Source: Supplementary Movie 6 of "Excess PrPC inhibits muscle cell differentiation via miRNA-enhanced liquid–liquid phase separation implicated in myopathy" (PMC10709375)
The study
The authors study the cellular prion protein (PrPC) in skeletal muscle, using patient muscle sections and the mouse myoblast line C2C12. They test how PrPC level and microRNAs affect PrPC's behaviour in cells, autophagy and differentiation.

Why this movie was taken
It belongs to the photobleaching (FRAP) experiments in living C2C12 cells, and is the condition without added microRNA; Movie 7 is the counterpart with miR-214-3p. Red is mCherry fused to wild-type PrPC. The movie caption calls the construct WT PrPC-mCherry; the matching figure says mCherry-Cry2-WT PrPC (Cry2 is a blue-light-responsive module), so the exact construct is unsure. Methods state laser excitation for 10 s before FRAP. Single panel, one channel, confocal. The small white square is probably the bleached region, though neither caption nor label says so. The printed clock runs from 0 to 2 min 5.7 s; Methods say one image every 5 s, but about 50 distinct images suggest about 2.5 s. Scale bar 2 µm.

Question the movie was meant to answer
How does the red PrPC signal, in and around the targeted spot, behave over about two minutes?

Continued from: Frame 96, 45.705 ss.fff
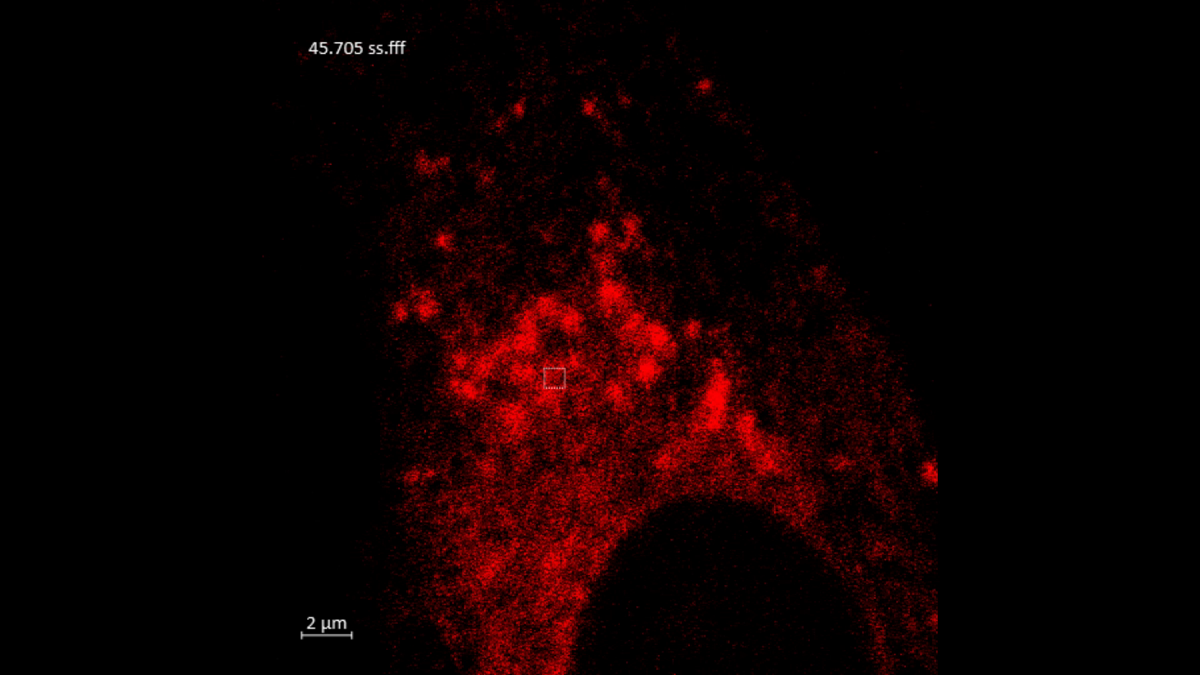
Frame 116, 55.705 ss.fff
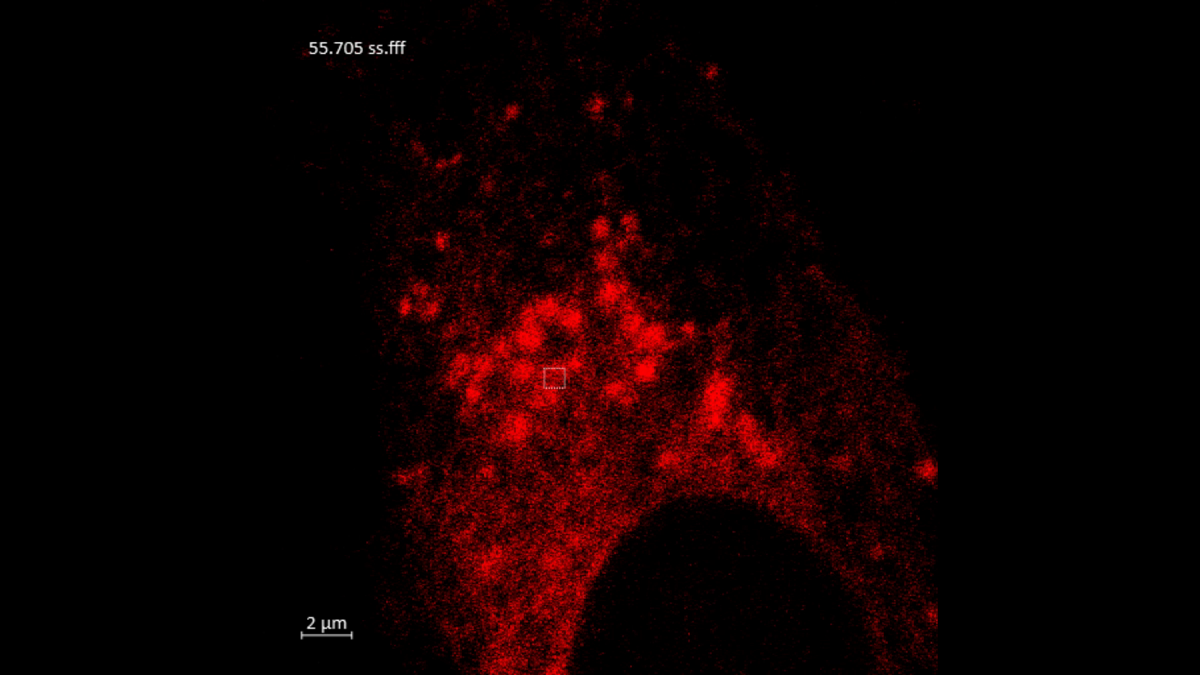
PrPC has recovered about 40-45% of its lost signal in the bleached square at 50.7-55.7 s, so the slow phase continues. The square itself has no compact core, but a brighter body now lies against its nuclear side, stronger than in the first 20 s, and the body on its left-arm side looks slightly clearer. PrPC moving in from the nuclear-side body, or that body shifting nearer, could both contribute to later filling.

The left arm has separated into beads again. A distinct body has also emerged in the chain leading from the opposite arm toward the cell edge, and the compact body close to the nucleus has reappeared; both persist for about 5 s, so they are more than single-image noise. Focus or local movement remains likelier than fresh PrPC gathering.

Near the cell edge, one punctum barely moved for 5 s, then shifted about 0.6 µm outward. This pause-and-step motion would suit a vesicle briefly engaging a motor, though one step proves little. Elsewhere a peripheral clump loosened progressively into separate puncta, probably several vesicles moving apart.

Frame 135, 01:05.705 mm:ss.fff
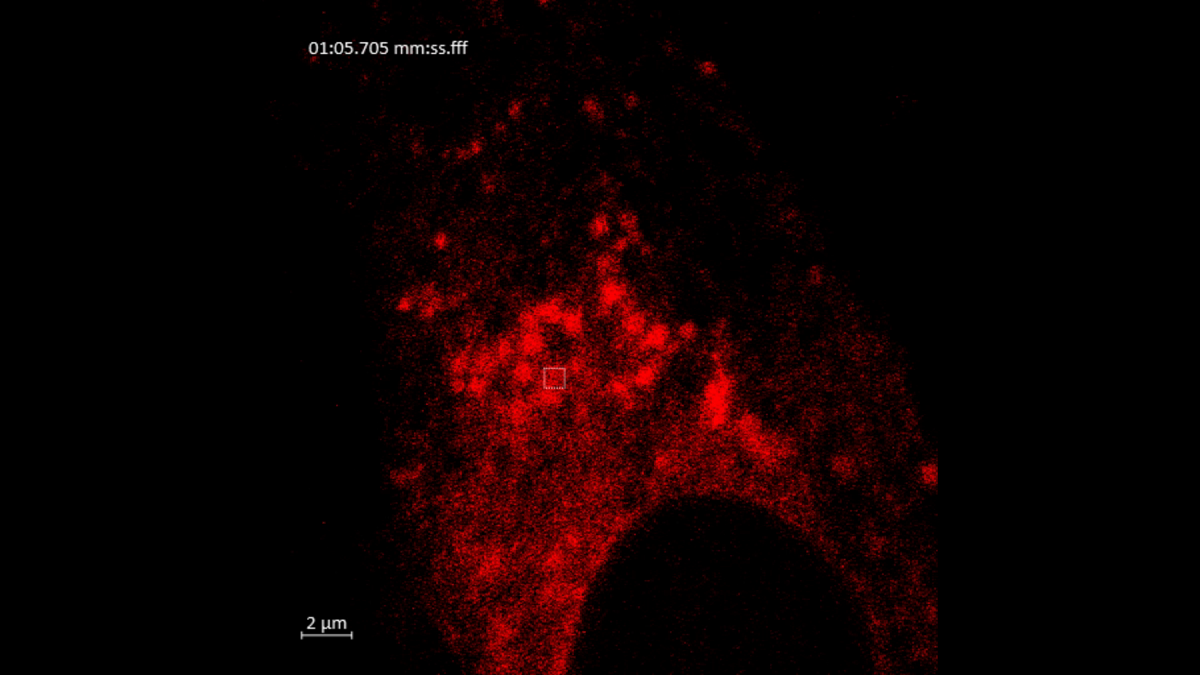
PrPC has regained about half of its lost signal in the bleached square by 60.7-65.7 s, about a minute after the tags were lost. The body bordering its nuclear side has stayed visible for 10 s and is at its brightest so far, making it the best candidate source. It may be passing PrPC inward, but a neighbouring compartment edging into the square would raise the signal in the same way.

Several PrPC compartments between the arc and nucleus have lost contrast. A rounded body near the target held its shape until about 60.7 s, then became diffuse, and the compact body near the nucleus turned hazy again. Because several faded while diffuse signal remained around them, a slight focus change is likelier than local PrPC dispersal.

Near the cell edge, a punctum in a small group appears to have moved about 0.9 µm along the periphery, in two steps of similar direction, while another nearby stayed put. That is the best hint so far of directed vesicle transport, although following one punctum within the group is uncertain.

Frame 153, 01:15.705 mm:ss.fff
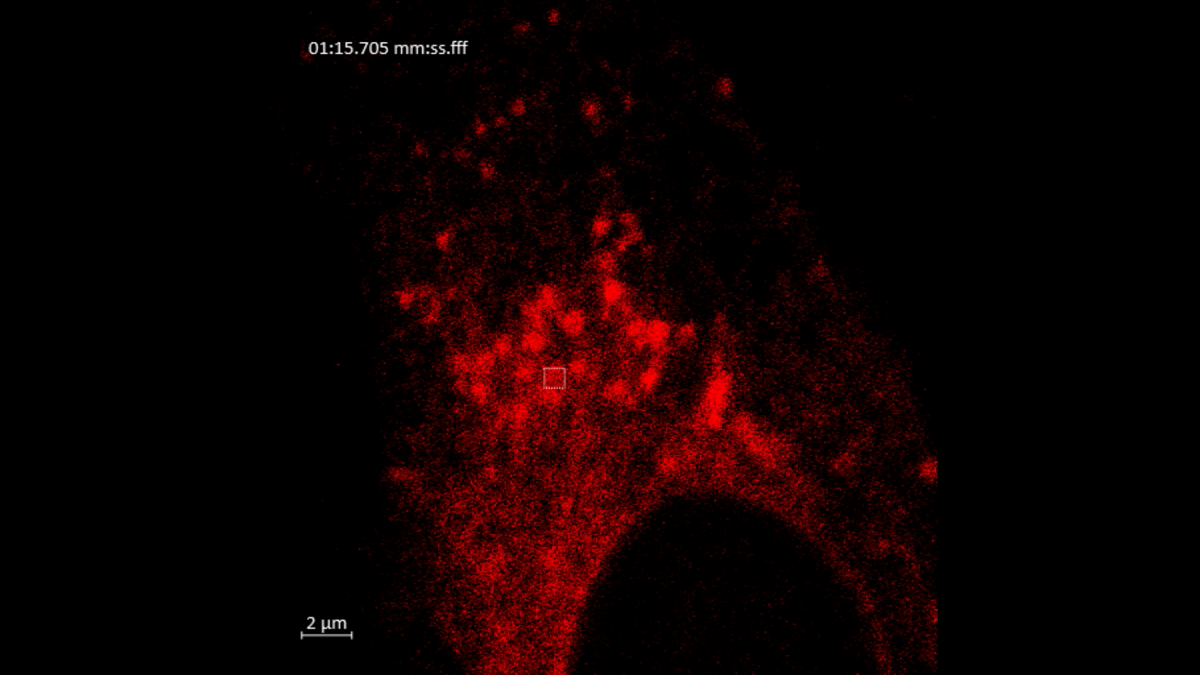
PrPC signal in the bleached square dipped at 70.7 s and then rose to nearly 60% of the loss by 75.7 s, so slow recovery continues through image-to-image noise. The body on its nuclear side has softened without a clear step inward. A small body toward the opposite arm has become distinct and stayed so for about 5 s, but it stops short of the square and is not an evident source. Gradual exchange between compartments, or turnover within an assembly, would both give such slow filling.

The left arm's inner end has resolved into a separate rounded body, while two neighbours on the opposite arm now touch, again without clear evidence of fission or fusion.

Near the cell edge, one punctum barely moved for 5 s and then shifted about 1 µm along the periphery, while another paused similarly before moving about 0.6 µm outward. A third stayed put, so drift is unlikely. If these are the same vesicles throughout, brief motor-driven runs are plausible.

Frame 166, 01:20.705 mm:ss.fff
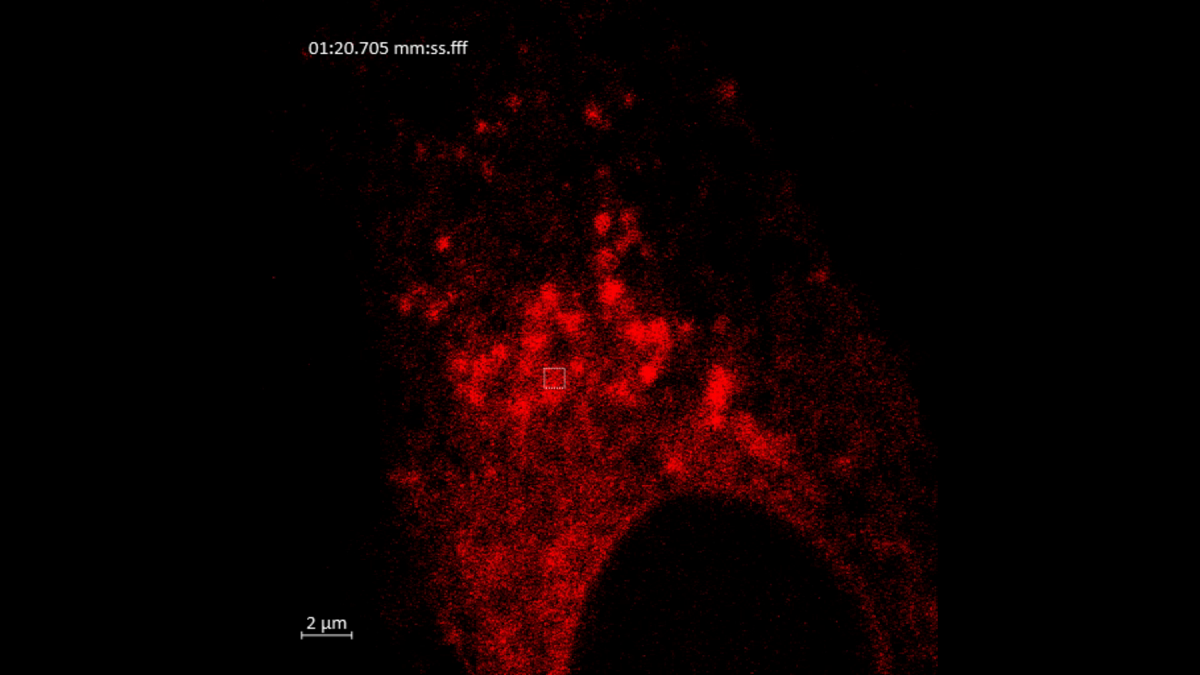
PrPC in the bleached square holds at a little over half of the lost signal at 80.7 s. The body toward the opposite arm remains visible beside it but looks smaller, not spread inward. Signal from the nuclear side meets the square's edge and reaches slightly inside, so that side may be contributing PrPC or carrying a neighbouring compartment inward. No separate compact patch stands in the square's centre yet.

On the opposite arm, the two touching bodies now appear joined by a curved band to the body below, again forming a hook. A similar hook appeared at 15.7 s and later broke into lobes, so flexible or closely packed compartments moving through the section remain likelier than lasting fusion. The left arm's rounded bodies have lost definition, while the compact body near the nucleus is clearer again.

Most traceable peripheral puncta shifted only about 0.1-0.3 µm, in differing directions, suggesting a pause after the longer steps. The punctum at the field's border has disappeared, probably by leaving the field or focal plane.

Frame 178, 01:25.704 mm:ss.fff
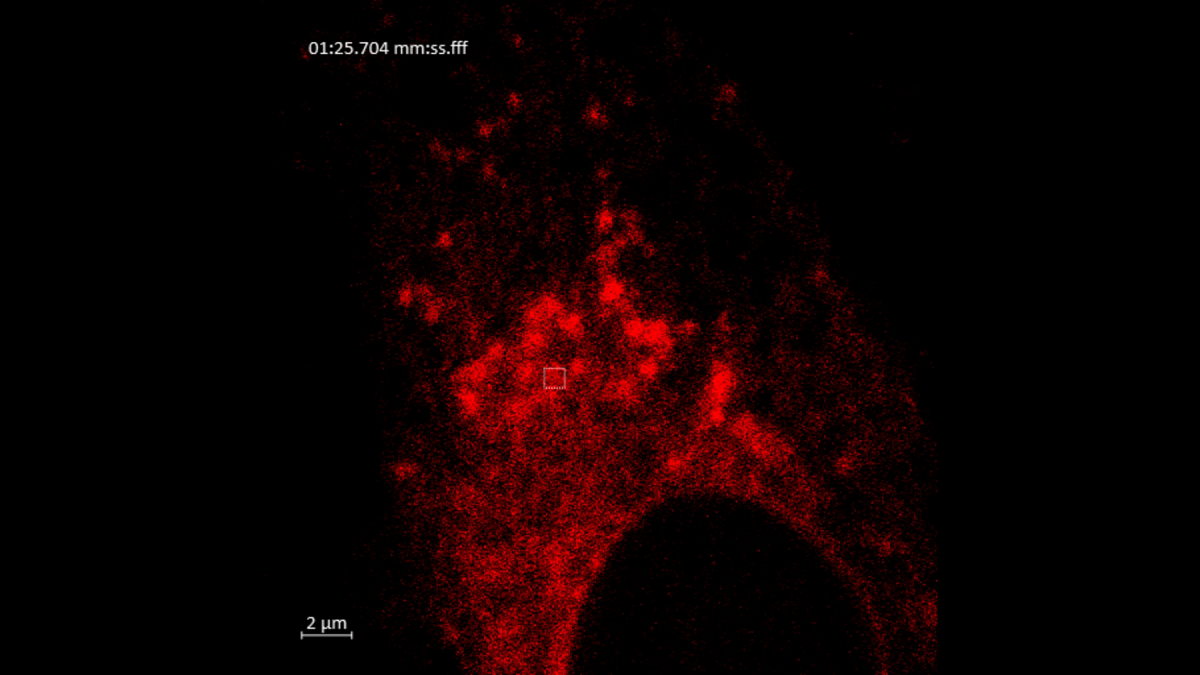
PrPC in the bleached square still holds a little over half of its lost signal at 85.7 s. The signal that met its nuclear edge 5 s earlier has softened, yet the square did not dim with it, so its brightness is not only overlap from that neighbour. The body toward the opposite arm persists, and another has become clearer toward the left arm. PrPC-rich compartments can evidently sit within about a micrometre of the target without filling it quickly, which fits slow exchange between separate membranes or within an assembly.

The hook on the opposite arm has broken again: its curved band has faded, leaving the lower body separate and dimmer. This second reversal strengthens the case for flexible or closely packed compartments crossing the section over lasting fusion. The left arm's outer end has condensed into a compact body, while a rounded one nearer the target has turned hazy.

Most peripheral puncta moved 0.3 µm or less, so their pause largely continues; one may have shifted about 0.6 µm, though its identity is uncertain.

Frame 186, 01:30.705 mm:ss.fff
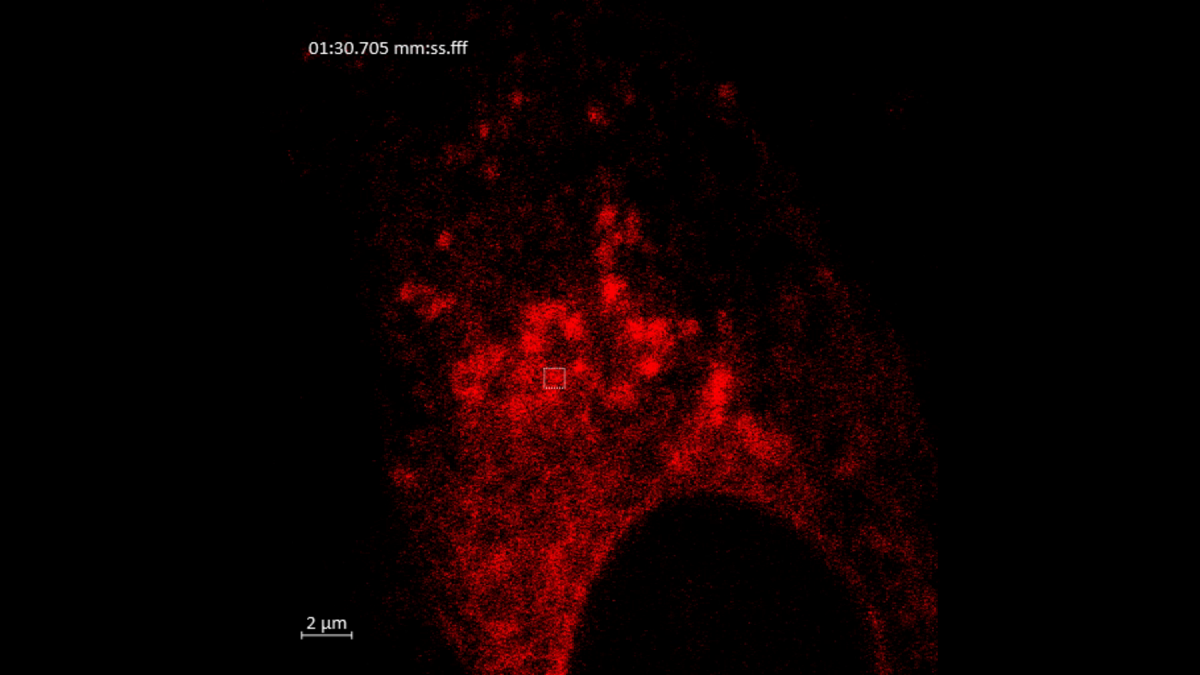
PrPC in the bleached square has reached its brightest since bleaching, with over 60% of the lost signal regained at 90.7 s. This stands outside the range of the first 30 s and extends a gradual rise, although the signal is still grainy with no well-defined compact patch. The body toward the opposite arm has now stayed beside the square for about 15 s without spreading in, while the one toward the left arm has blurred into haze. Neither identifies the source, and the slow filling still favours restricted exchange over one freely shared pool.

The left arm's outer end has opened from a compact body into a loop with a dimmer centre, and the bodies at its inner end now form an arch. Curved Golgi elements, a larger endosome in cross-section or a ring of small vesicles could each look like this. The compact body near the nucleus is hazy again, as in its earlier cycles through focus.

Most peripheral puncta shifted 0.3 µm or less; one in a pair near the cell edge moved roughly 0.6 µm and now looks elongated, perhaps a vesicle caught between neighbours.

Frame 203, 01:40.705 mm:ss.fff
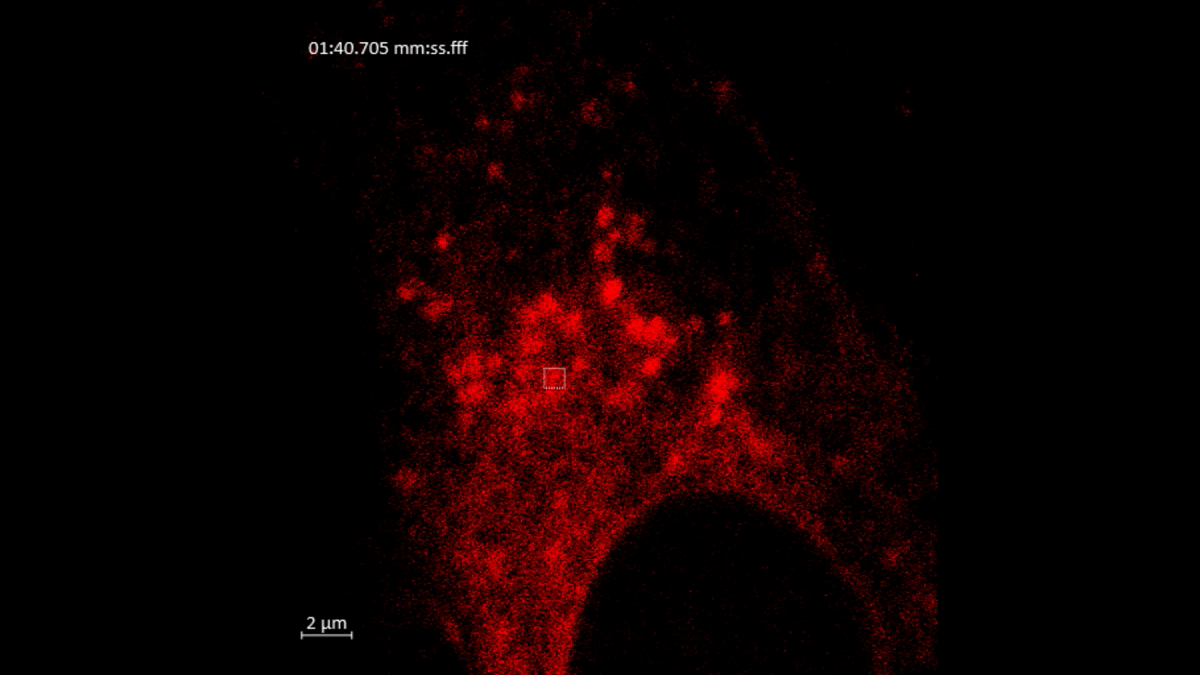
PrPC in the bleached square holds about 60-65% of its lost signal at 95.7-100.7 s. It is now about one and a half times as bright as its immediate surroundings, and its brightest part lies near the square's centre, so a faint local concentration is re-forming there. Exchange into the original compartment and arrival of a PrPC-bearing neighbour remain alternatives. The body toward the opposite arm dimmed by 95.7 s and regained only a little definition, without moving inward.

The loop at the left arm's outer end had broken into separate small bodies by 95.7 s and stayed that way, which favours a ring of clustered vesicles or Golgi fragments over one large endosome. The arch at the inner end has also become patchier. The tall body nearest the nucleus now tapers to a small knob, but its fission is not shown. The compact body near the nucleus has returned again, as in its earlier cycles through focus.

Most peripheral puncta moved 0.3 µm or less over 10 s, so these vesicles remain largely paused or tethered.

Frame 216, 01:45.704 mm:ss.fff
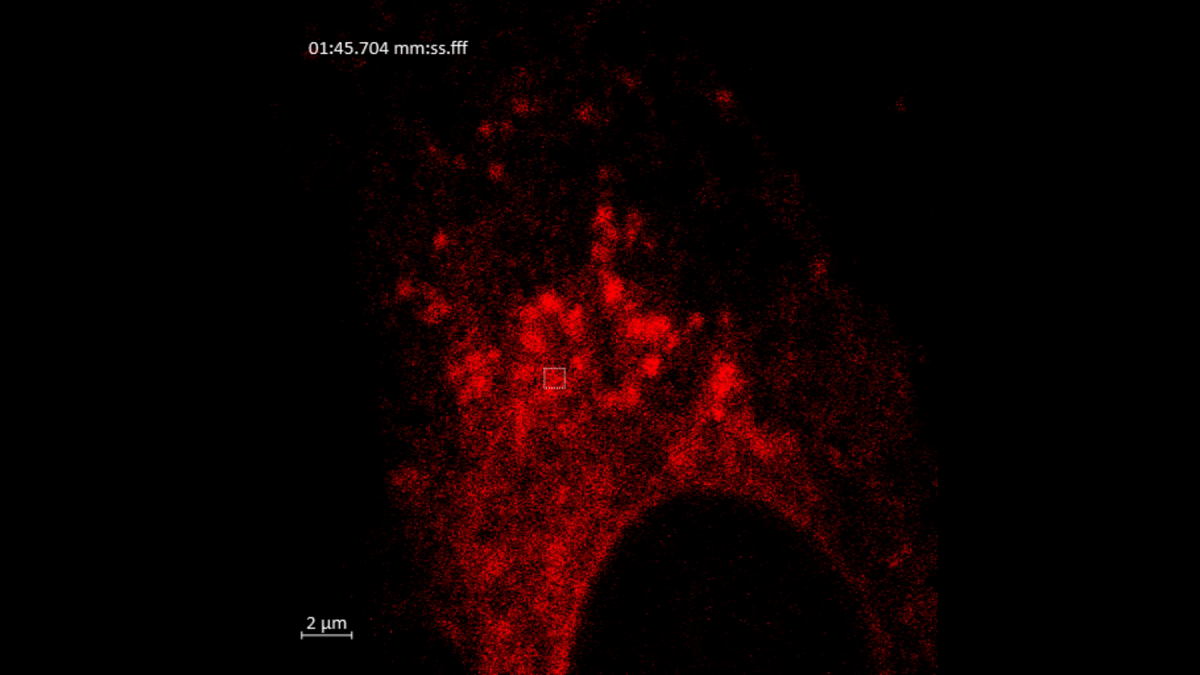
PrPC in the bleached square stands at a little over half of its lost signal at 105.7 s, slightly below the previous image but still clearly brighter than the surrounding cytoplasm. The body toward the opposite arm has sharpened slightly without spreading in. Partial, slow replacement of a concentrated pool remains a reasonable reading, and the rise may be levelling off.

The left arm's arch has resolved into three bodies around a dimmer centre, reversing the patchiness seen 5 s earlier. On the opposite arm, the inward-curving end has also become clearer, although a gap still separates it from the body above. These changes suit clustered compartments shifting through the section; fusion is not shown. A narrow streak, about 1-1.5 µm long, has appeared on the nuclear side of the target. It could be a PrPC-containing tubule or aligned vesicles, but one image cannot distinguish them.

The compact body near the nucleus has broadened into haze again. Most traceable peripheral puncta moved 0.3 µm or less, so their pause continues.

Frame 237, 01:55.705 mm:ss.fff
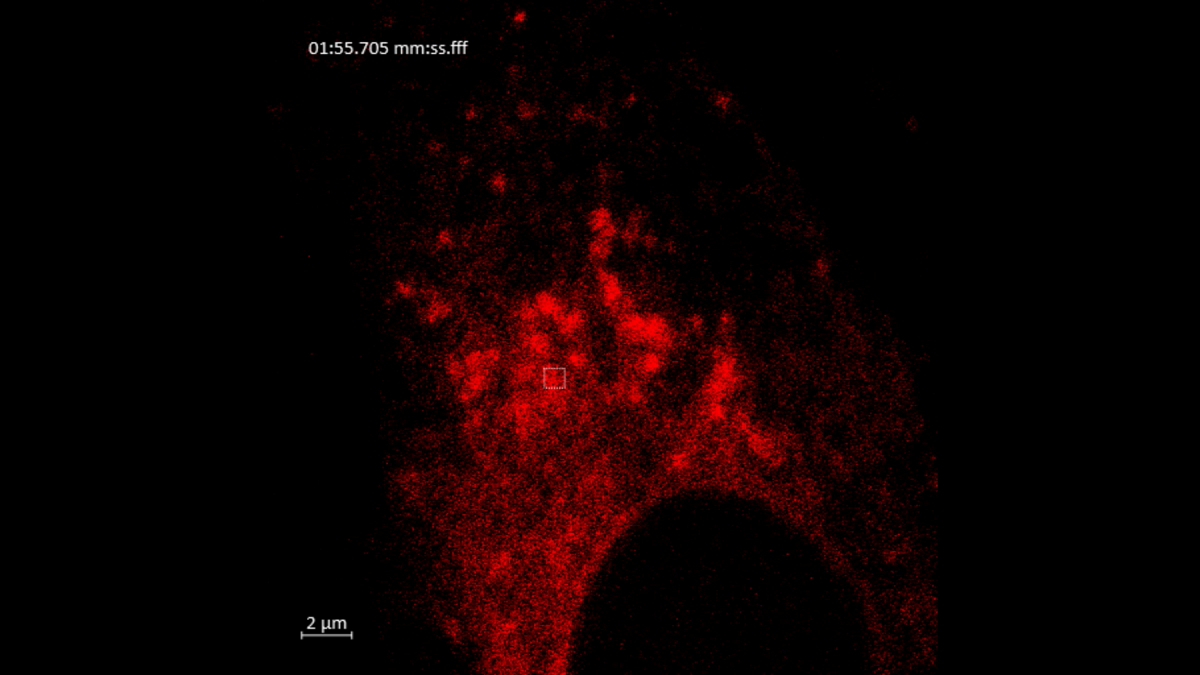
PrPC in the bleached square rose to about two-thirds of its lost signal at 110.7 s and stands near 57% at 115.7 s. Recovery has varied around 60% since about 90 s, so it is levelling off short of complete in this record, with an uneven local brightening in the square's inner and left-arm parts. The body toward the opposite arm has sharpened again without spreading in and is not an evident source.

The streak on the target's nuclear side shortened into a compact body by 110.7 s, then dissolved into haze, so it was more likely compartments crossing the section than a lasting tubule. The opposite arm's inward-curving end has faded too, while the compact body near the nucleus has returned, as in earlier cycles through focus.

Near the cell edge, the pause has ended for some vesicles. One punctum appears to have moved outward in two similar steps, about 0.8 µm in all, while another moved inward by about 0.5 µm, then nearly stopped; others barely moved. Such independent, opposing motion suits brief motor-driven transport better than drift. A bright punctum has newly appeared farther out, its origin unseen.

